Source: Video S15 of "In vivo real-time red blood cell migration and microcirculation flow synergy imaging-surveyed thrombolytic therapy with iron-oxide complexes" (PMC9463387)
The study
The authors induce a clot in a leg vessel of anaesthetised ICR mice with filter paper soaked in ferric chloride, and follow blood flow by label-free capillary microscopy (CM) and laser speckle imaging, with or without clot-dissolving drugs.

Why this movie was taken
It belongs to a series (before the clot, then 10 min, 1, 2, 6 and 12 h after injection) for IPN@UK, iron-oxide nanoparticles coated with the clot-dissolving enzyme urokinase, given by tail vein. This one is the 1 h time point, identified from file numbering; no label is printed in the frames. Single greyscale CM view, no dye: 420 nm light and crossed polarizers, contrast from absorption by red blood cells, so blood should look dark. The camera runs at 60 frames per second; the playback rate of this file is not stated. No clock or scale bar.

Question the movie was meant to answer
What is the state of red blood cell movement in the imaged vessels at this time point?

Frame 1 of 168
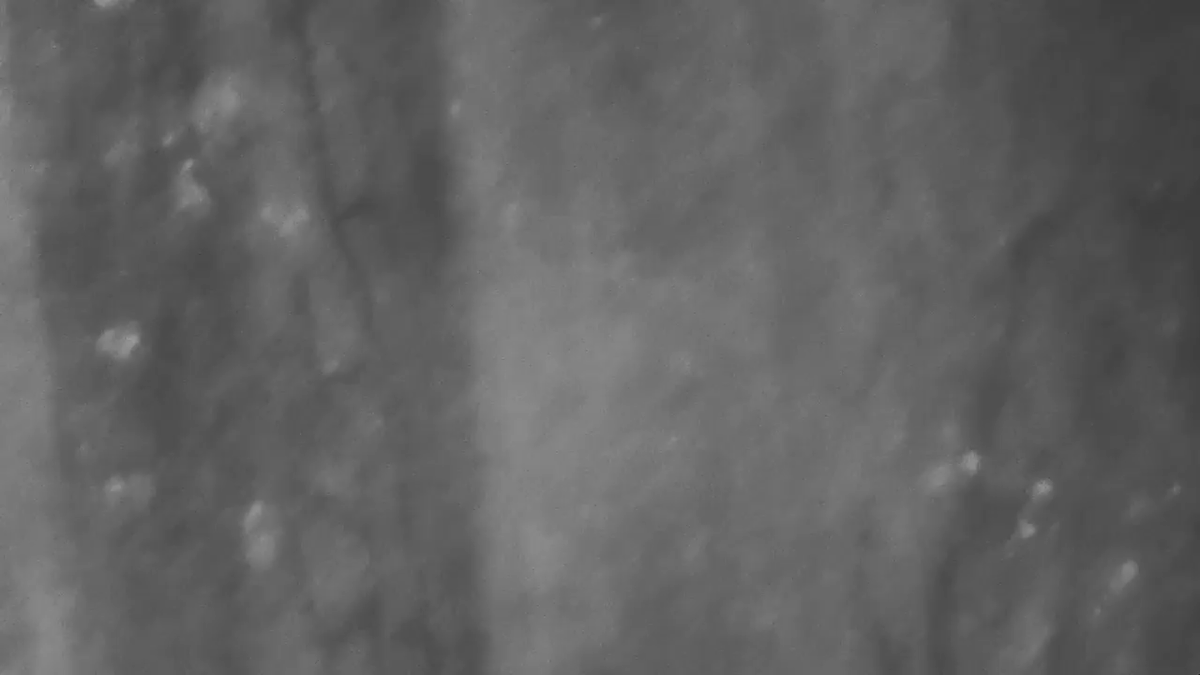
The vessels of the mouse leg carry blood packed with red cells, whose haemoglobin absorbs strongly at 420 nm, so a perfused or blood-filled lumen should look dark against paler muscle and connective tissue. The broad, straight-sided dark band is probably the larger vessel. A much finer dark line with a short side branch runs along it, and a second narrow one curves down the far side of the paler tissue; both are likely small vessels holding red cells.

Ferric chloride injures the endothelium, and in other work this leads platelets and fibrin to trap red cells and block the lumen. Urokinase converts plasminogen to plasmin, which cuts fibrin. The movie asks whether, one hour after the urokinase-coated particles were injected, red cells are moving again.

At this moment the broad band is only moderately and unevenly dark, with no individual red cells or sharply bounded clot resolved. Patchy absorption could reflect unevenly packed red cells, residual thrombus, or overlying tissue; the pale patches cannot be assigned to plasma gaps or clot from one image. Darkness shows that haemoglobin is present, not that it is flowing, because stalled blood absorbs too. Only displacement of the pattern along the vessel in later frames can show flow.

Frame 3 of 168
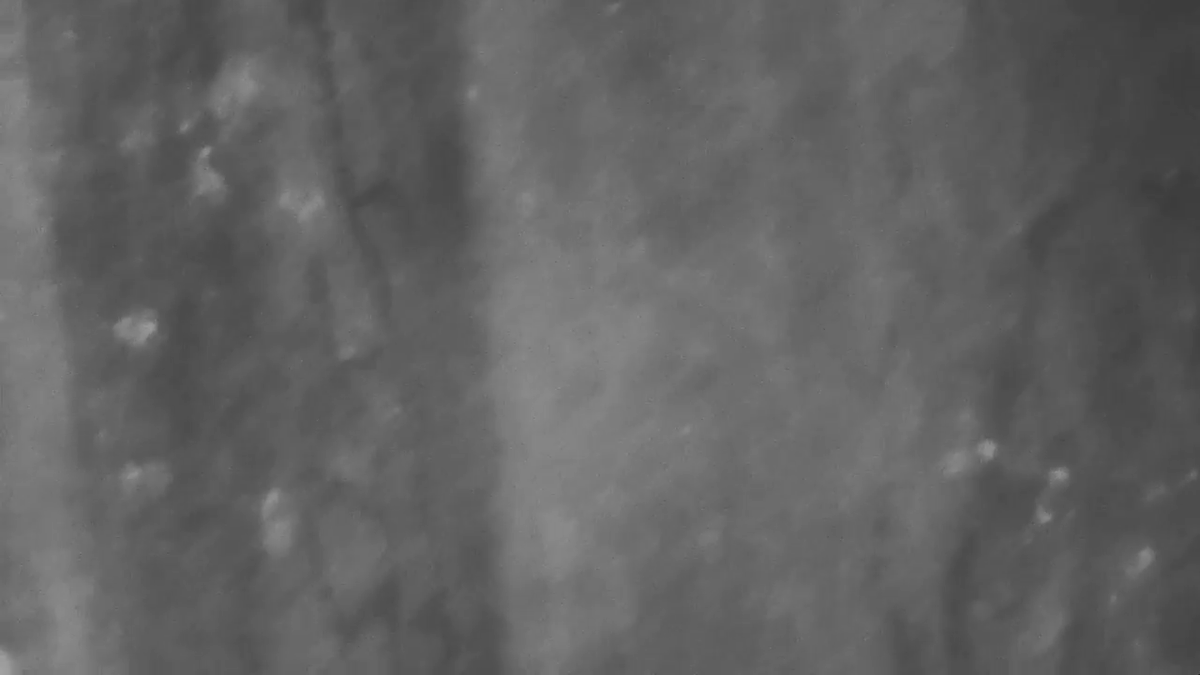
The leg tissue moves as one piece over this interval, and the blood shows no separate movement of its own. The wall of the broad band, the fine vessel with its side branch and the curved vessel on the far side all move together by nearly the same small distance, obliquely to the vessels. The dark patches inside the band go with them and keep their places against the wall. The cause is probably breathing or a small shift of the limb or camera; two frame steps cannot separate these.

This sharpens the earlier test: flow must show as pattern moving relative to the vessel wall, not just across the view. None is resolved here, but stasis is not established either. If these are consecutive camera frames, only about 33 ms has passed. Slow cells would barely move, while fast, densely packed cells could pass as an even absorbing column without trackable gaps.

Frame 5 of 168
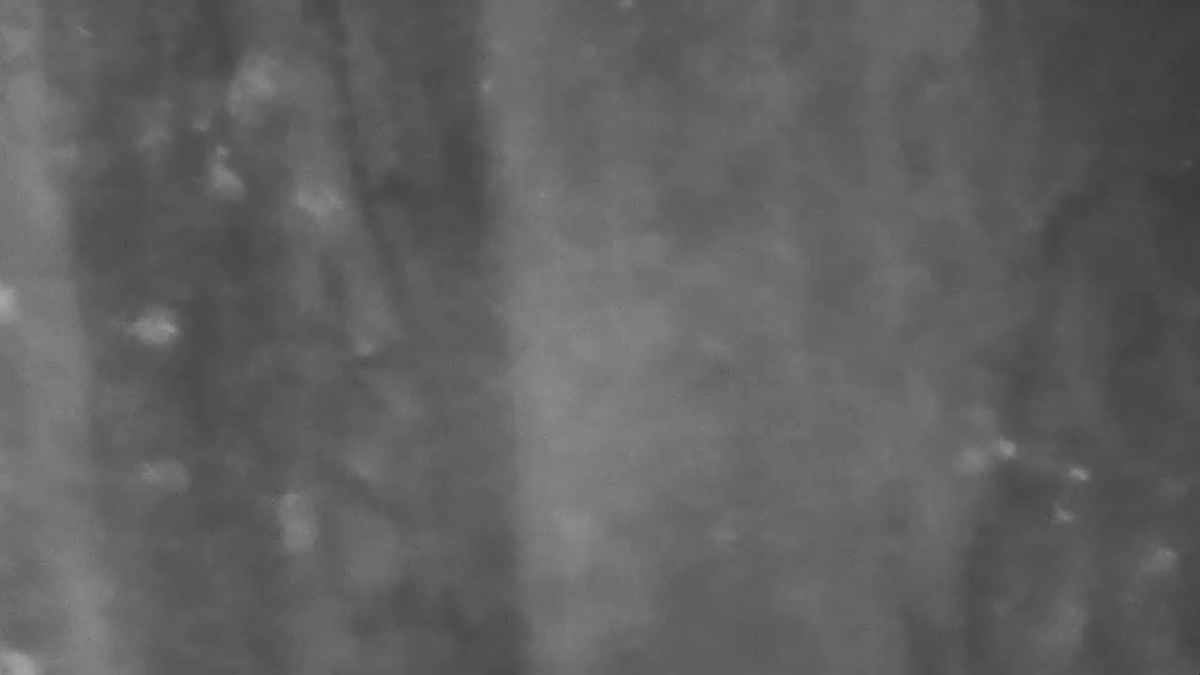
The limb tissue keeps moving as one piece, and the red cells still show no separate flow. The broad band's walls, the fine vessel with its side branch and the curved vessel on the far side all shift the same way, almost straight across the vessel axis, with the larger step in the second half of the interval. Blood would travel along the lumen, so this is bulk movement, probably from breathing or a shift of the limb or stage.

The compact pale spots in the band keep their spacing from the wall and the fine vessel. That argues against their being plasma gaps swept along in fast flow, and makes fixed tissue or surface features more likely, although stationary contents would behave the same way. The fainter mottling blurs and changes during the faster movement, too inconsistently to count as red cells advancing. Slow flow, or a fast uniform column of cells, therefore remains possible, and clot dissolution cannot yet be judged.

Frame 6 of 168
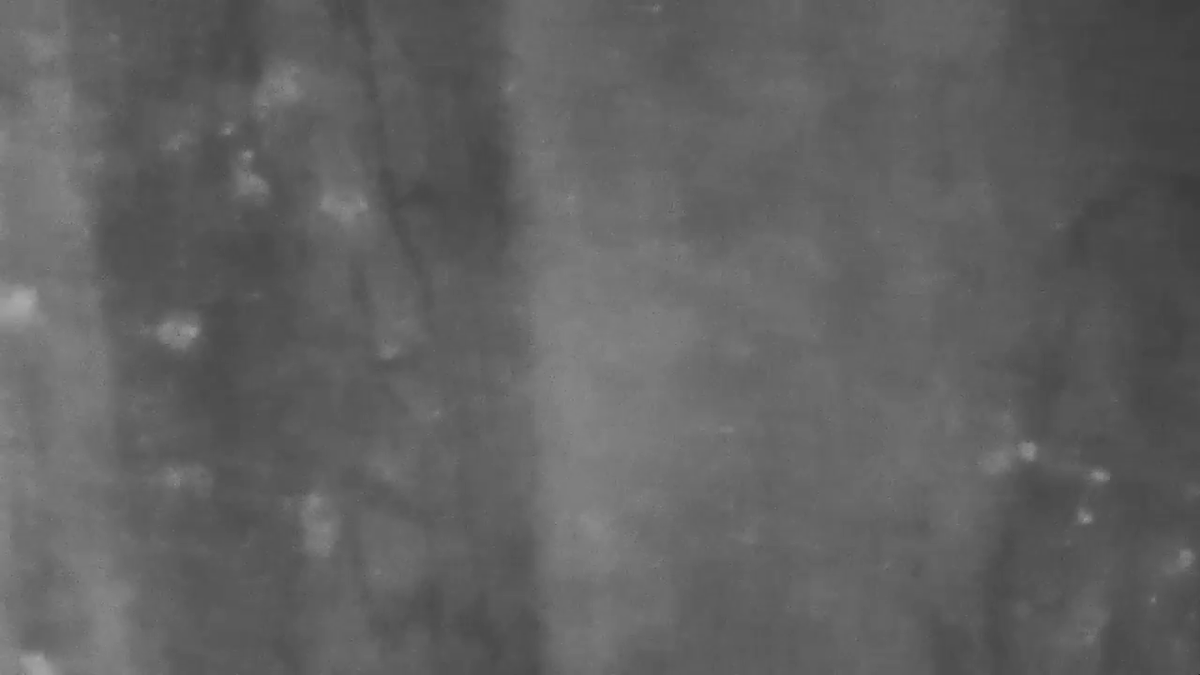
The limb makes its largest sideways step so far, about three times the previous ones, and the red cells show no separate movement along the vessels. Both walls of the broad band, the fine vessel and its side branch, and the curved far-side vessel all jump the same way. A sudden breath or limb twitch could do this, but so could a few missing camera frames, so no speed should be read from it.

The shift is slightly smaller toward one end of the vessels, the end that moved further in the step before. Over the two steps together both ends travel equally. The tissue is therefore probably not stretching or tilting; the camera more likely records the two ends at slightly different times.

The compact pale spots travel with the walls. Similar spots lie on the paler tissue outside the band, which further favours surface or tissue features over plasma gaps between red cells.

The fine vessel stays dark, so it probably still holds red cells. Whether they are stalled, slow or flowing as a uniform column remains unresolved, as does any effect of urokinase.

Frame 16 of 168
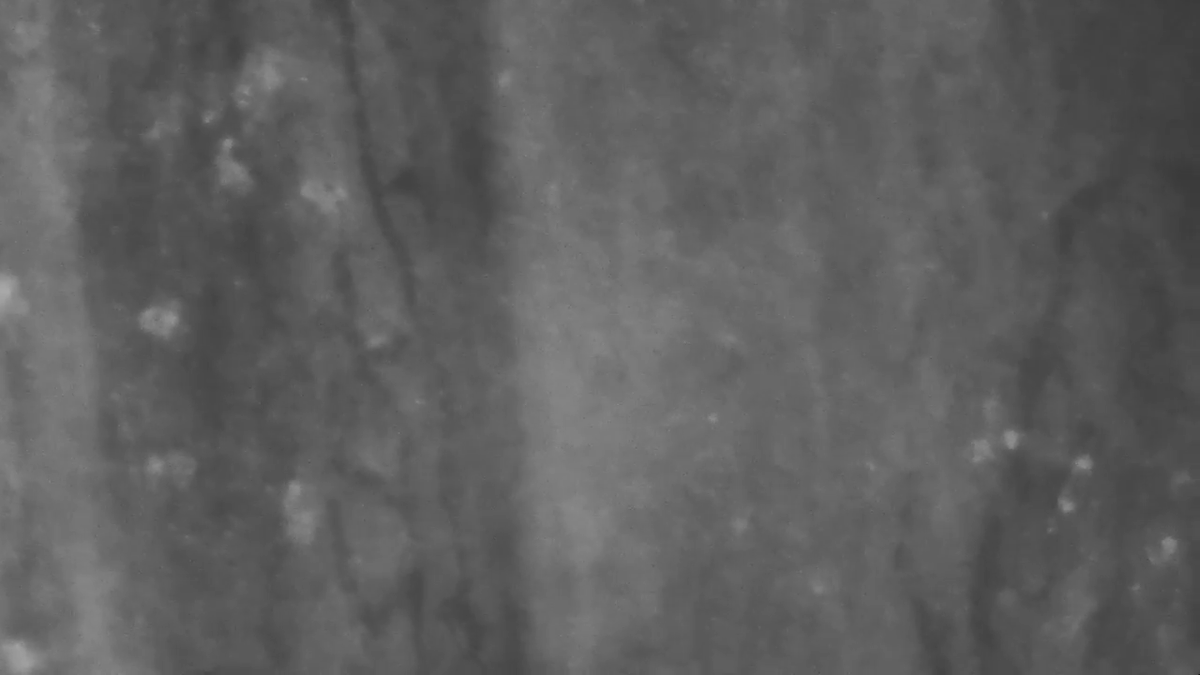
The limb tissue stops, then swings back, while the red cells still show no movement of their own. Up to about frame 10 the tissue barely shifts. It then moves obliquely, and its sideways part now runs opposite to the earlier slide, undoing about a quarter of it by frame 16. The band's edges, the fine vessel and the far-side vessel share the movement. A slide, a pause and a return suit breathing, but one turn does not make a rhythm.

As the tissue slows, a small vessel network comes into view. The fine vessel is now a continuous dark line, with thin branching lines further along the band, and the far-side vessel can be followed further. Surface texture sharpens too, so this is clearer imaging rather than vessels newly filling with blood.

These fine lines are darker than the parts of the band they cross, so calling the band the larger vessel is less secure; it could be a deeper, blurred vessel or darker tissue. No gap or dark segment visibly travels along the fine vessels, which probably hold red cells, either stalled or in a uniform moving column.

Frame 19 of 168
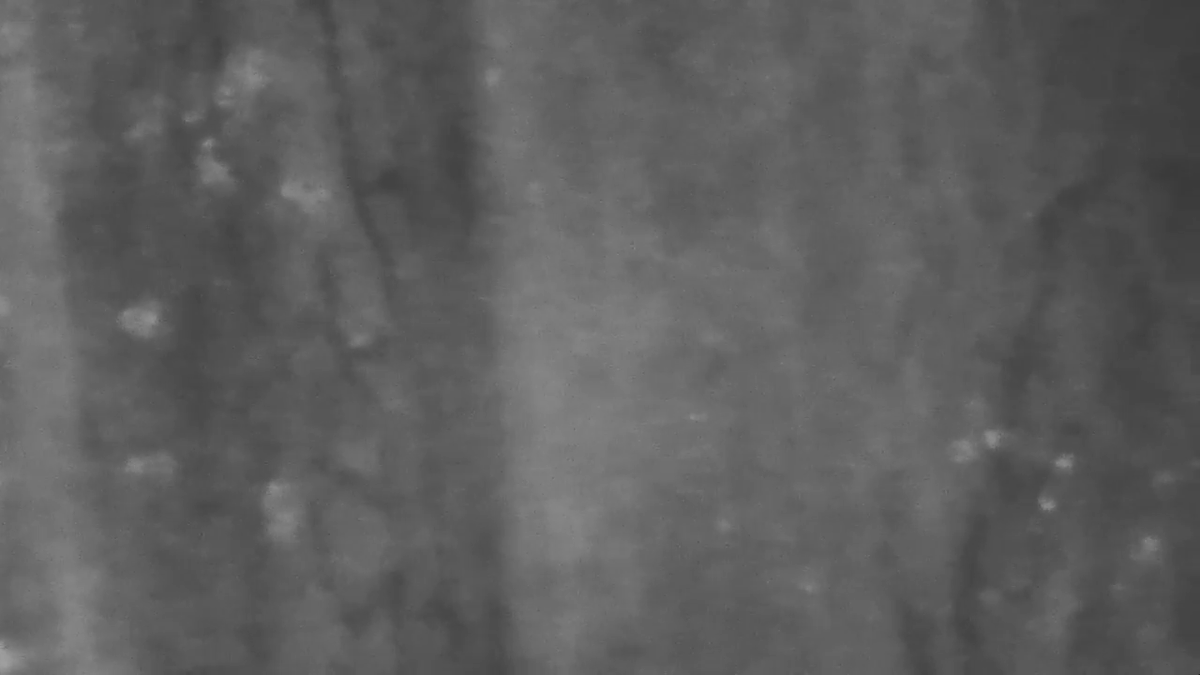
The limb tissue keeps sliding as one piece, now almost straight across the vessel axis, and the red cells show no separate movement along a lumen. The broad band's edges, the fine vessel and the far-side vessel shift by similar amounts, unevenly, with the largest step at the end. That unevenness probably reflects breathing or limb movement, although irregular frame timing could exaggerate it.

The fine vessel and its thin branches look fainter at the end, but this does not mean red cells have left them. Nearby surface texture softens too, and a small point in the paler tissue is smeared along the direction of motion, so blur explains the loss of contrast. The fine vessel remains dark, its side branch stays in place, and no gap passes along it.

Sideways sliding would not mimic flow along these vessels, but the blur can hide small red cell displacements. Flow and any effect of urokinase therefore remain unresolved.

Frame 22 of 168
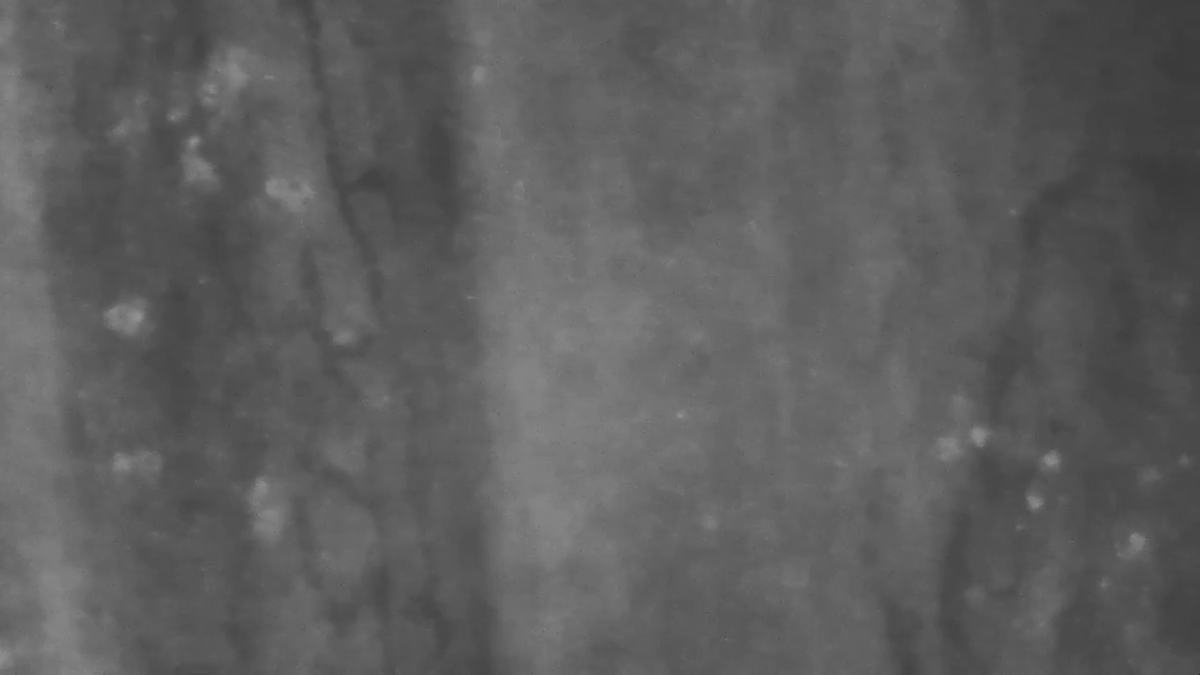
The limb tissue slows but keeps swinging back across the vessel axis, and the red cells in the small vessels still show no movement of their own. Most of the shift comes in the first step, and the next two are about a third of it. By frame 22 the limb has undone more than four fifths of its first sideways slide. The band's edges, the fine vessel and the far-side vessel move together, so this is again bulk motion. An outward slide followed by a return is what breathing would produce, although a limb relaxing after a twitch could do the same.

As the tissue slows, the fine vessel and the thin network regain some contrast, and the smeared point in the paler tissue becomes more compact. This supports blur, rather than loss of red cells, as the reason they faded.

The last two frames are a somewhat fairer test of flow: the fine vessel stays continuously dark, with no gap or dark segment advancing from the branch point. Stalled cells or a uniform moving column would both look like this over so short a time, so reperfusion remains unresolved.

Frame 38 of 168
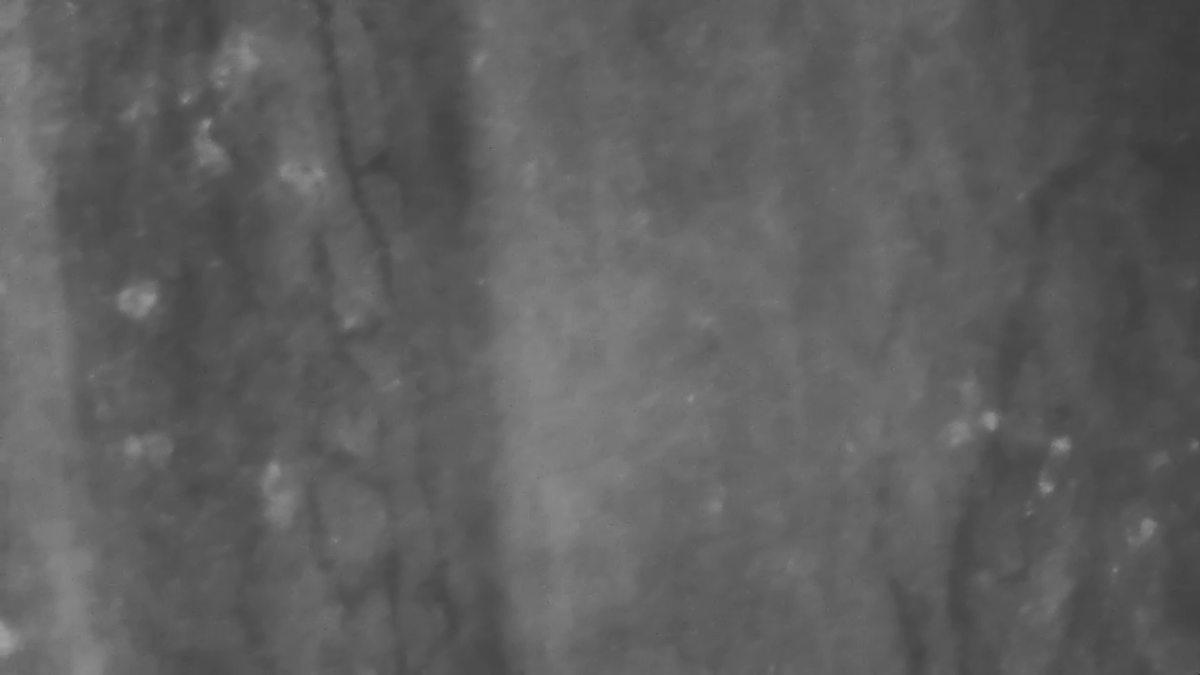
The limb tissue finishes its return, pauses and then sets off sideways again, its second turn across the vessel axis. The red cells still show no movement of their own. The return ends by about frame 25, close to the sideways position at the start of the movie. The tissue then nearly rests until frame 30 and moves back the other way through frame 38. The band's edges, the fine vessel and the far-side vessel move together. Two turns about 17 frames apart, each with a short rest, strengthen breathing as the probable driver, though they do not yet establish a rhythm.

The tissue also drifts along the vessel axis, most clearly late on. This component could mimic flow, but the surface spots share it, so it is not red cell transport.

During the pause, the fine vessel is well resolved: its dark branch point and the short neighbouring line keep their places, and no gap or dense segment advances. This modestly weakens slow flow with visible gaps; stalled blood or an unbroken moving column still fits, so reperfusion remains unproven.

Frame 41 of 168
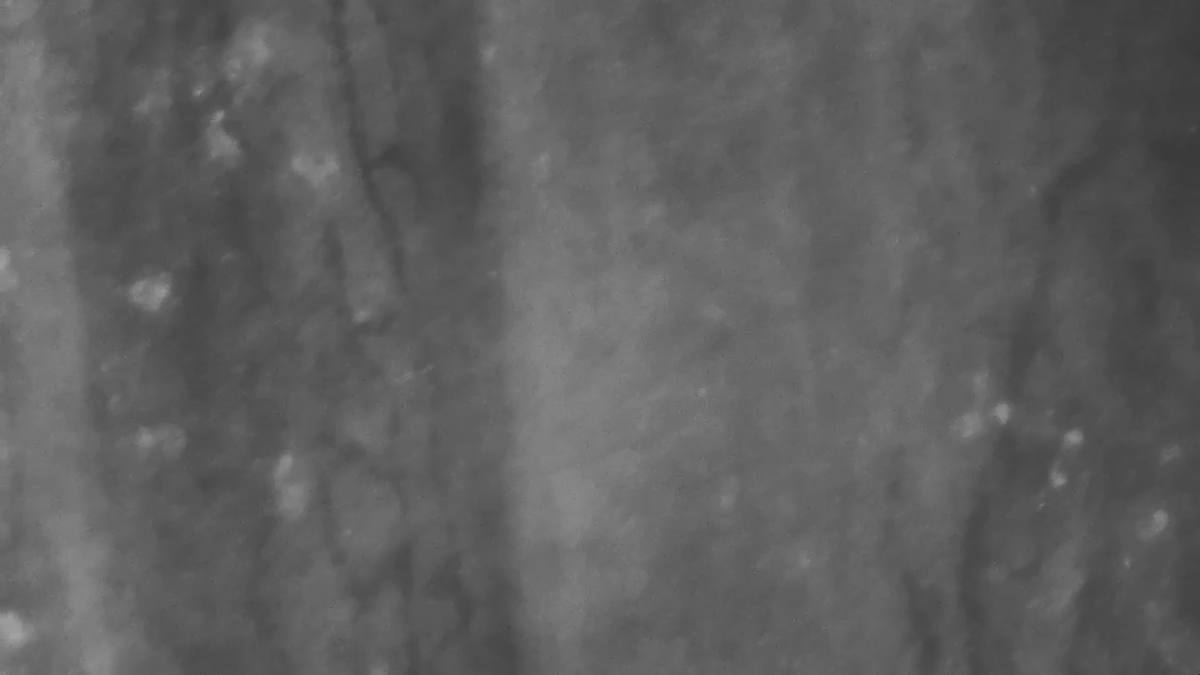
The limb tissue shifts obliquely as one piece, and the red cells still show no transport of their own. The band's edges, the fine vessel with its side branch, the far-side vessel and the surface spots all move by nearly the same amount, with the largest step between frames 39 and 40. Much of this shift lies across the vessels, but part runs along them, and because surface spots share that part it cannot be counted as flow. Breathing remains the probable driver, though these few frames show no further reversal.

The fine vessel loses some contrast, and the thin lines further along the band fade with it. The side branch stays at its junction. No dark segment travels between them, so blur from the faster step explains this better than red cells moving from one vessel to another. Both main small vessels still appear to hold red cells, but stalled blood and an even moving column remain indistinguishable here.

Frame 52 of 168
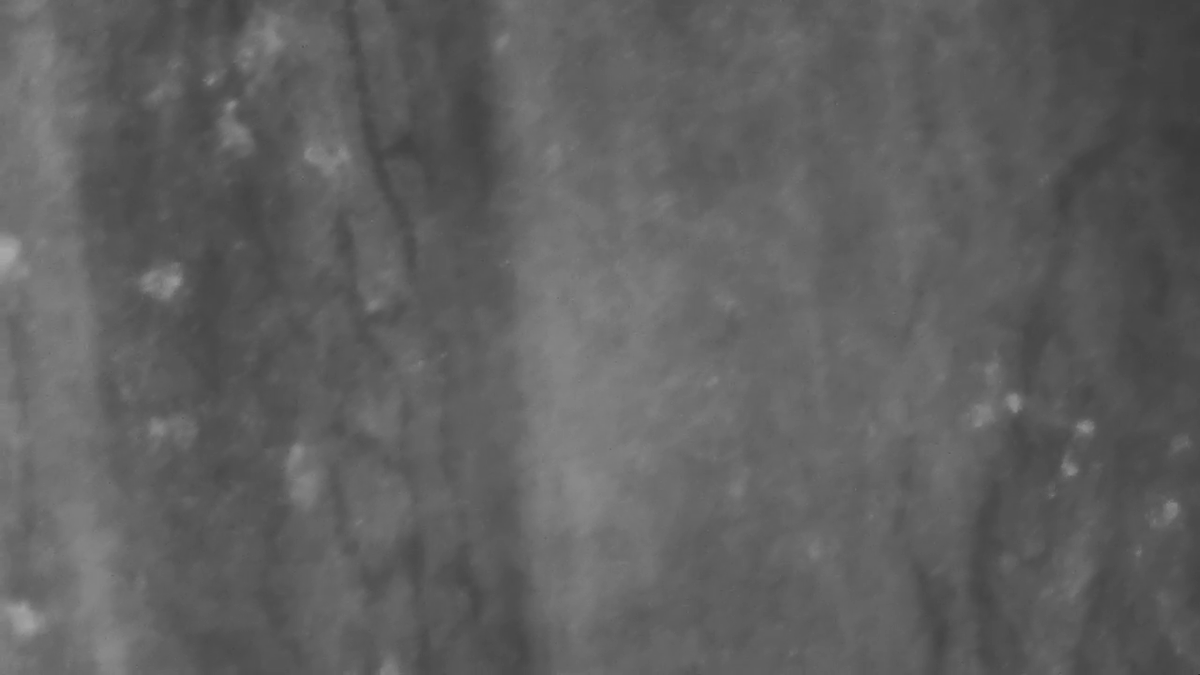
The limb tissue nearly rests for most of this interval, giving the red cells one of their fairest tests so far, and they still show no transport of their own. After a small first step, the tissue creeps obliquely until about frame 50, then moves faster in the same direction. The band's edges, both small vessels and the surface spots keep their spacing throughout. No reversal occurs, so breathing is still only probable.

While the tissue is slow, the fine vessel, its side branch and the thin network further along resolve well. The dark junction at the side branch stays fixed, and no gap or dense segment leaves it. In other capillary beds, flowing red cells often show passing plasma gaps, so their absence modestly favours stalled blood. An even column, or gaps too small or fast to sample, remains possible. The softening at the end accompanies faster tissue motion, so it does not show red cells clearing.

